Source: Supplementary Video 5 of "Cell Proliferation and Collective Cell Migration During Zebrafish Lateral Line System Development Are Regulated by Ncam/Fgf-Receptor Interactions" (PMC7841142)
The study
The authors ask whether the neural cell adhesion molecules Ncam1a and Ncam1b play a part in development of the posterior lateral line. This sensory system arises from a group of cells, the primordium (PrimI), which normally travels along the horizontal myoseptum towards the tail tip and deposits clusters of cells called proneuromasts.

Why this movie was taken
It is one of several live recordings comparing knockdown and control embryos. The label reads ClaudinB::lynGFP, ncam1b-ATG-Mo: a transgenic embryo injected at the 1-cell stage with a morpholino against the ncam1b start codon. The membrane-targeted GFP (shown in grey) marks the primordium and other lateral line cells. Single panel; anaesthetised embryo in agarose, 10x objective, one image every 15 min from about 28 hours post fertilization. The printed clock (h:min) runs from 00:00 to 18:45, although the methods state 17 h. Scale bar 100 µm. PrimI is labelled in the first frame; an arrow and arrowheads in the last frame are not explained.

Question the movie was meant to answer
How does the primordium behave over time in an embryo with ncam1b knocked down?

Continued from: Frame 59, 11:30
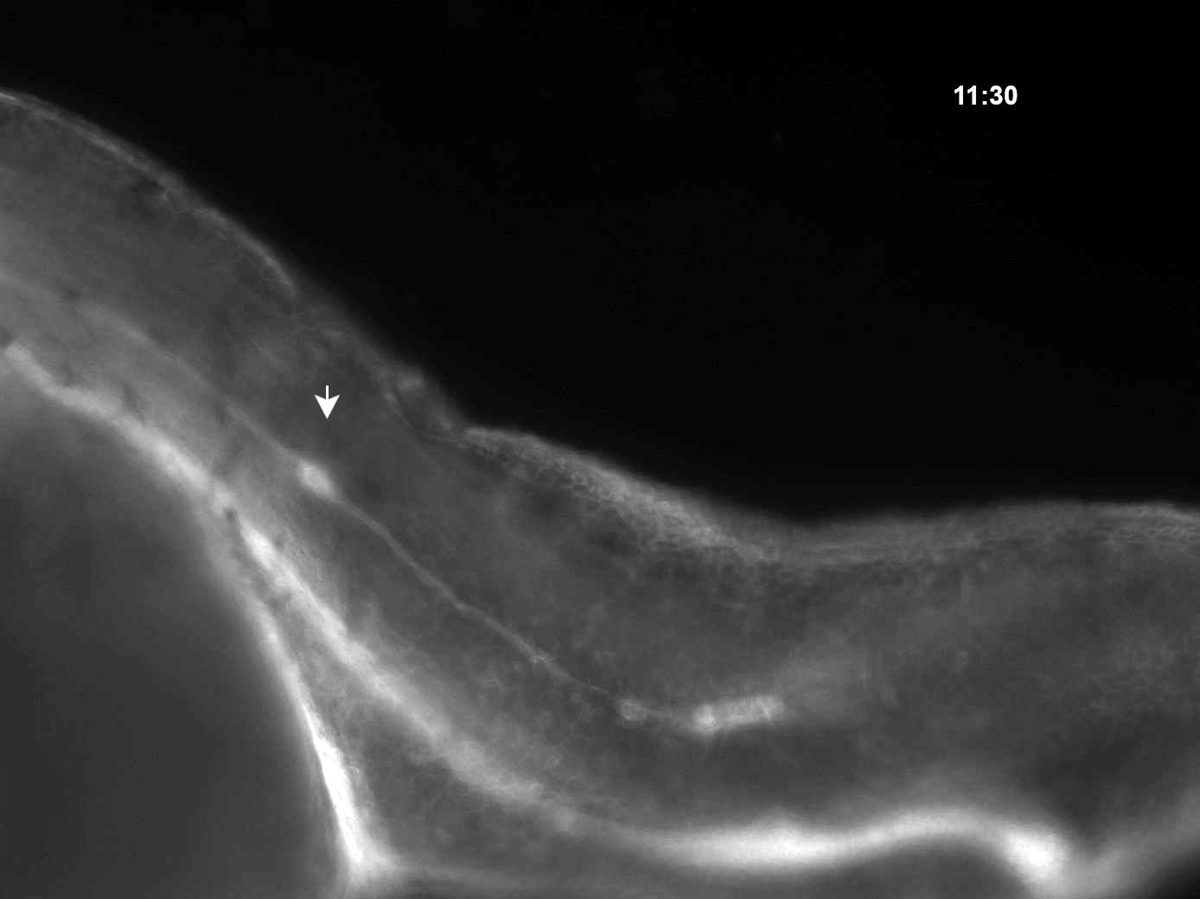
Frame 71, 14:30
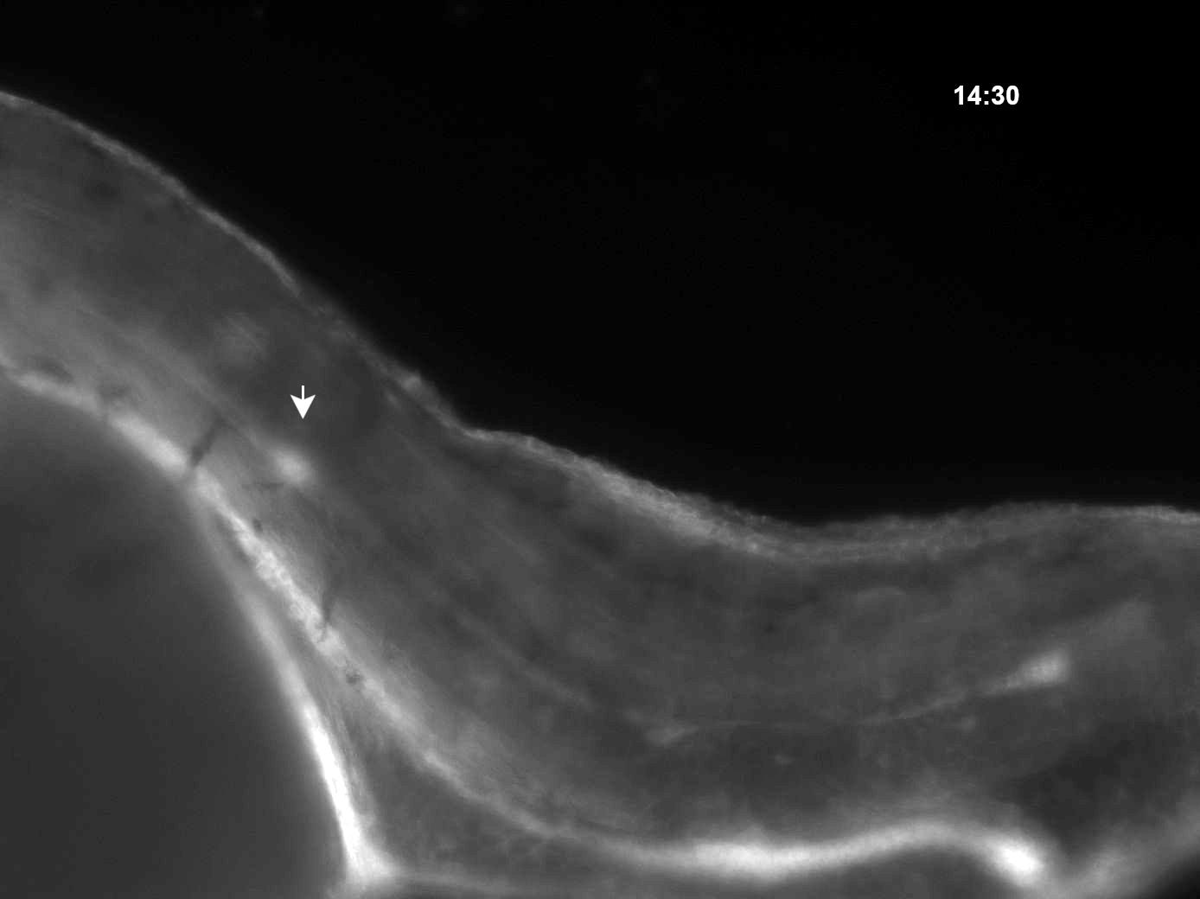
PrimI's cells now migrate steadily along the tail axis, while the cohort keeps shrinking. The tip averages about 75-80 µm/h, with the fastest step at the start, and reaches the level of the cloaca by 14:30. Guidance therefore holds after the detour. At roughly 42 hpf, wild-type primordia are usually nearing the tail tip, so this one remains late. However, the control-injected primordium filmed in the same study is also still along the yolk extension at 14:00, so part of the lateness probably reflects recording conditions.

The small clump slows, then stays nearly in place as a faint spindle, joined to PrimI by a lengthening strand. This supports reading it as a tiny deposit, though a mature rosette is not resolved. No full-sized cluster follows, and the cohort ends as a short wedge with a drawn-out rear. Probably its cells are leaving as interneuromast chain cells faster than proliferation replaces them, or rosettes form poorly; defocus limits this judgement.

The first proneuromast persists, its slight headward shift mostly shared with nearby tissue. Melanophores darken along the yolk, so development continues. The glow ahead of PrimI still fits the opposite primordium.

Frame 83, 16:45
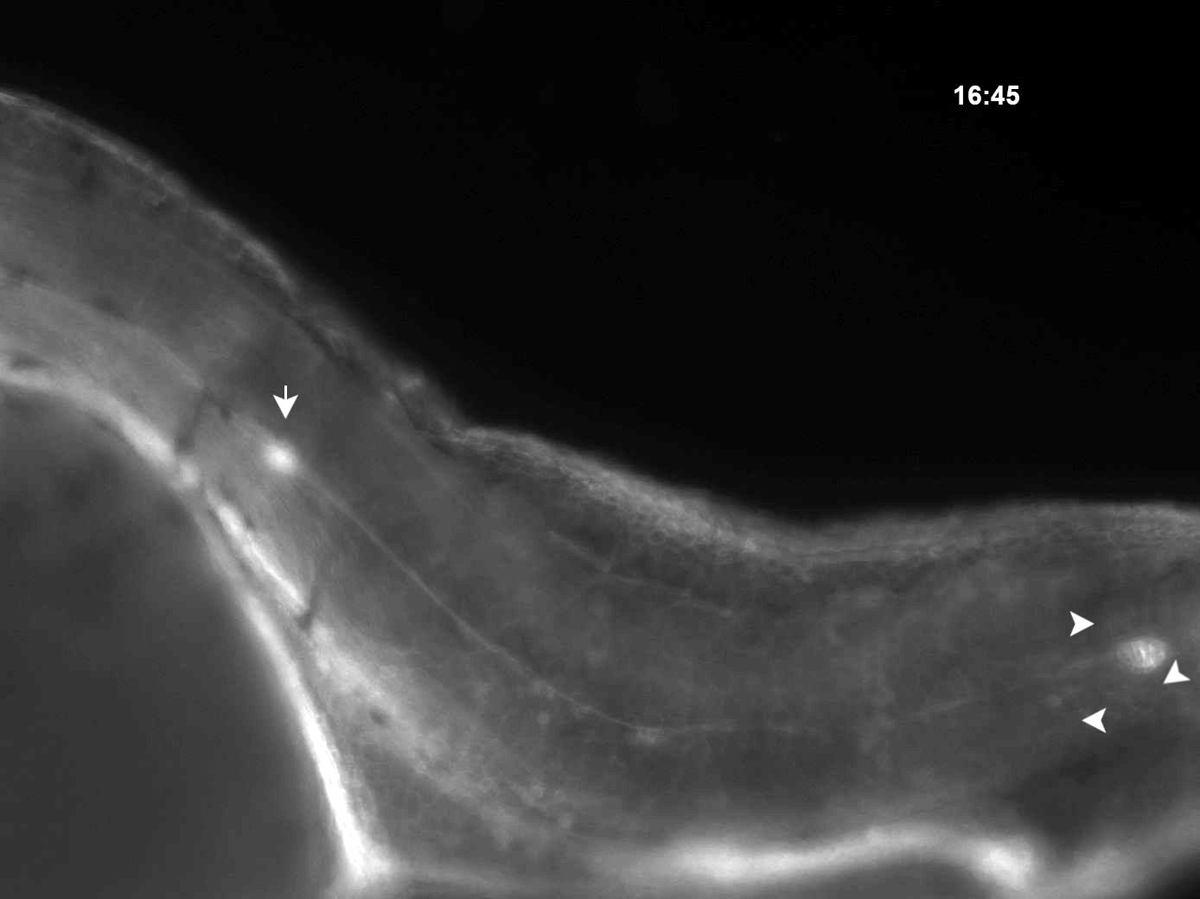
PrimI begins a second departure from its course: the cohort stops just tailward of the cloaca and gathers into a ball. Its tip advances at nearly the recent pace until 15:45, then barely moves for an hour while the rear catches up. The front flares at 16:00 and bulges ventrally by 16:30, and the tapered wedge becomes a compact oval by 16:45. The authors write "headwards" at 15:45 and trace a turn with arrowheads, but the cell mass itself has not yet moved headward. The ventral bulge suggests that leading cells are starting to swing round, and membranes running across the long axis suggest reorienting cells. The stable guidance I inferred at 14:30 was therefore temporary.

Other work shows primordia sometimes making U-turns when the Cxcl12a trail is interrupted (PMC1847803), so the cohort may have lost its cue or its grip. It may also have become too small to keep its front-rear polarity. Its tight packing argues against lost cohesion.

The first proneuromast stays compact and fixed, with a continuous thin strand, probably interneuromast cells or nerve-associated tissue, leading to the faint second deposit.

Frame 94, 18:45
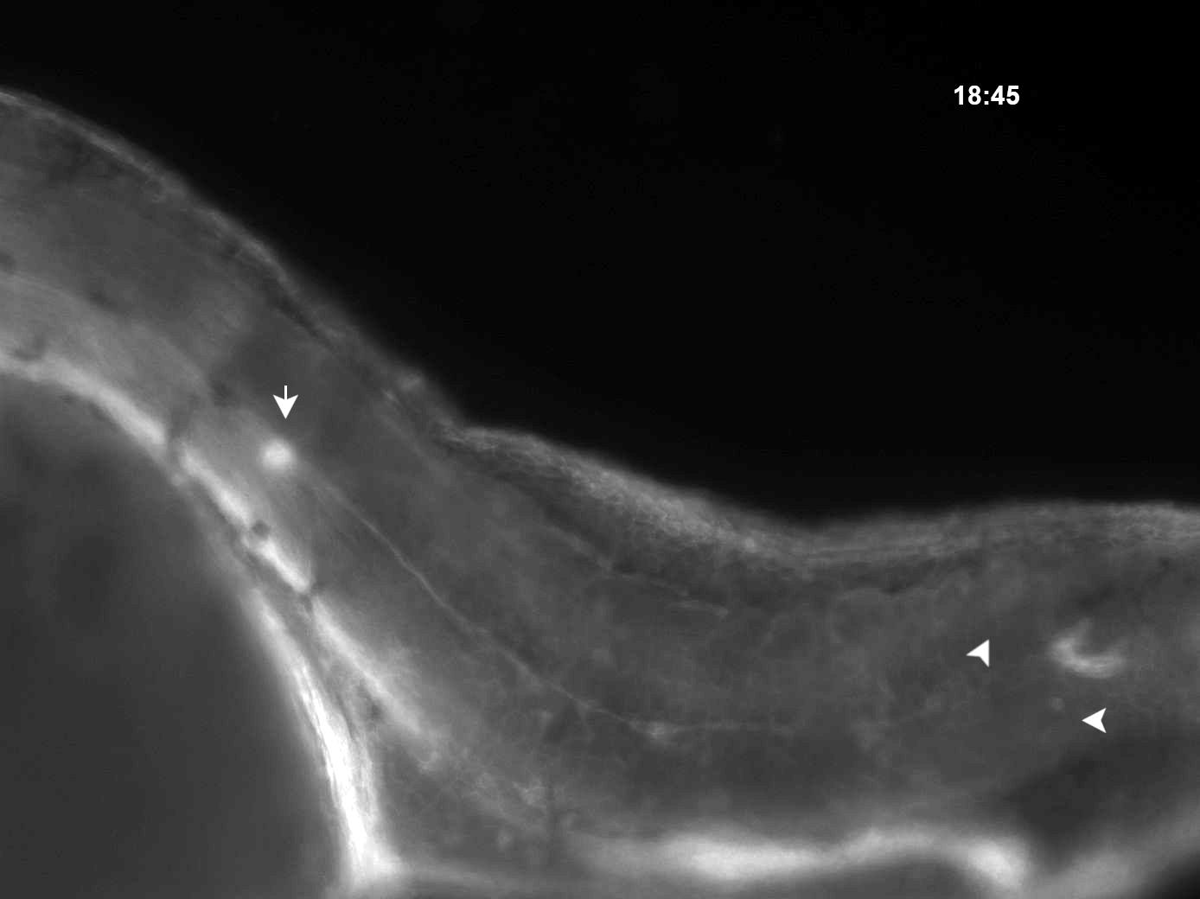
PrimI's cells complete their U-turn and migrate headward, so the cohort did not simply stall or lose motility. From 17:15 the compact oval points headward and slightly ventrally, stretches along the tail axis and moves back at about 30 µm/h, well under half its earlier tailward speed, covering roughly one body length by 18:45. That weakens my suggestion that it had become too small to hold a front-rear polarity.

The headward end emerges ventral to the strand laid on the way out, on the side where the front had bulged, so the leading cells probably looped round and kept the lead. In other work, a primordium meeting an interrupted chemokine trail doubles back in this way rather than swapping its ends (PMC1847803). A gap in the trail or lost contact with the path could have triggered it here; neither is visible.

By 18:30 the headward end turns dorsally, and by 18:45 it forms a hook. The authors mark this "tailwards", but the bulk is still shifting headward at much the same pace. Probably the leading cells are starting another turn.

The cells still bend as one cohesive band. One compact proneuromast remains, with its thin strand, at roughly 47 hpf, whereas the control-injected embryo in the same study has four by about 44 hpf. That contrast fits a knockdown effect, but one embryo without rescue cannot tie it specifically to Ncam1b.

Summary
The posterior lateral line primordium is a cohesive migrating group of cells. In other work, its cells follow Cxcl12a along the myoseptum, generate their own gradient and leave rosettes behind as proneuromasts. Here PrimI begins as an intact cohort about 150 µm long, still in the anterior trunk, and moves slowly at first (20-25 µm/h), then averages about 60 µm/h from 03:45 to 06:45. A first cluster starts to lag at about 02:45 but creeps tailward on a tether for over 200 µm, settling and compacting only between 09:15 and 11:30. PrimI drifts ventrally off the myoseptum at about 08:45 and slows, then regains the tail axis from about 09:30 and speeds up to 70-80 µm/h. It leaves a strand of probable interneuromast cells and one faint, tiny possible deposit, and shrinks to about half its starting length by 11:30 and about a third by 14:30. Just tailward of the cloaca its front bulges ventrally and it rounds up (16:00-16:45). It moves headward from 17:15 to the end at about 30 µm/h, its headward end finally curling dorsally into a hook.

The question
In this ncam1b-knockdown embryo, PrimI remains cohesive and motile but migrates at uneven speed and with unstable direction. It strays ventrally (08:45-09:15), recovers (09:30-11:30), stops beyond the cloaca (15:45-16:45), reverses headward (17:15-18:45) and has not resumed a tailward run by 18:45. It leaves one clear proneuromast plus a doubtful second. The study's other recordings help: control-injected and sibling primordia hold their course at roughly 55-75 µm/h, and the control-injected one leaves four deposits by 16:00. Here PrimI starts further rostral and moves at about a third of that speed at first, but later matches it, so slowness is mainly early, while misrouting and sparse deposition are the lasting differences. In another ncam1b morphant PrimI also descends to the pronephric duct, returns, and leaves a single deposit, so straying is not unique to this embryo. The movie therefore describes this primordium's behaviour clearly and differs plainly from the controls, but it does not prove a specific requirement for Ncam1b: there is no rescue, and developmental delay, morpholino toxicity or body bending could contribute. Later work finds ncam1b mutants with only mild primordium changes, attributed to partial compensation by ncam1a (PMC13026480). The outcome after 18:45 is unknown.

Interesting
First, PrimI reverses without dispersing. Its front bulges ventrally before the cohort rounds up, and the headward end emerges ventral to the old strand, which favours a loop led by the same leading cells over an exchange of ends. In other work, primordia meeting an interrupted chemokine trail double back in this way (PMC1847803). The reversal is clear; the mechanism is only probable. Tracking mosaic-labelled nuclei alongside a Cxcr4b/Cxcr7b or Cxcl12a-signalling reporter, with cxcl12a staining of the path, would separate a looping front from repolarisation and show whether the cue is missing.

Second, the first cluster moves for hours before compacting. Some creep is normal, as the control-injected embryo's first deposit also slides about 65 µm over 4-5 h, but here it travels over three times as far. Its cells may be pulled through persistent junctions or stop migrating late. I am fairly sure of the delay, less so of the cause. Laser-cutting the tether would help: if the cluster stops, it was being pulled. Confocal imaging of apical markers would show when its rosette matures.

Third, PrimI shrinks while leaving little beyond a thin strand, suggesting poor proliferation, cell death or excess loss into the chain. Confidence is moderate, because focus varies. Counting nuclei in three dimensions, with division and death markers, in morphants with and without rescue and in ncam1b mutants and sibling controls would test this.

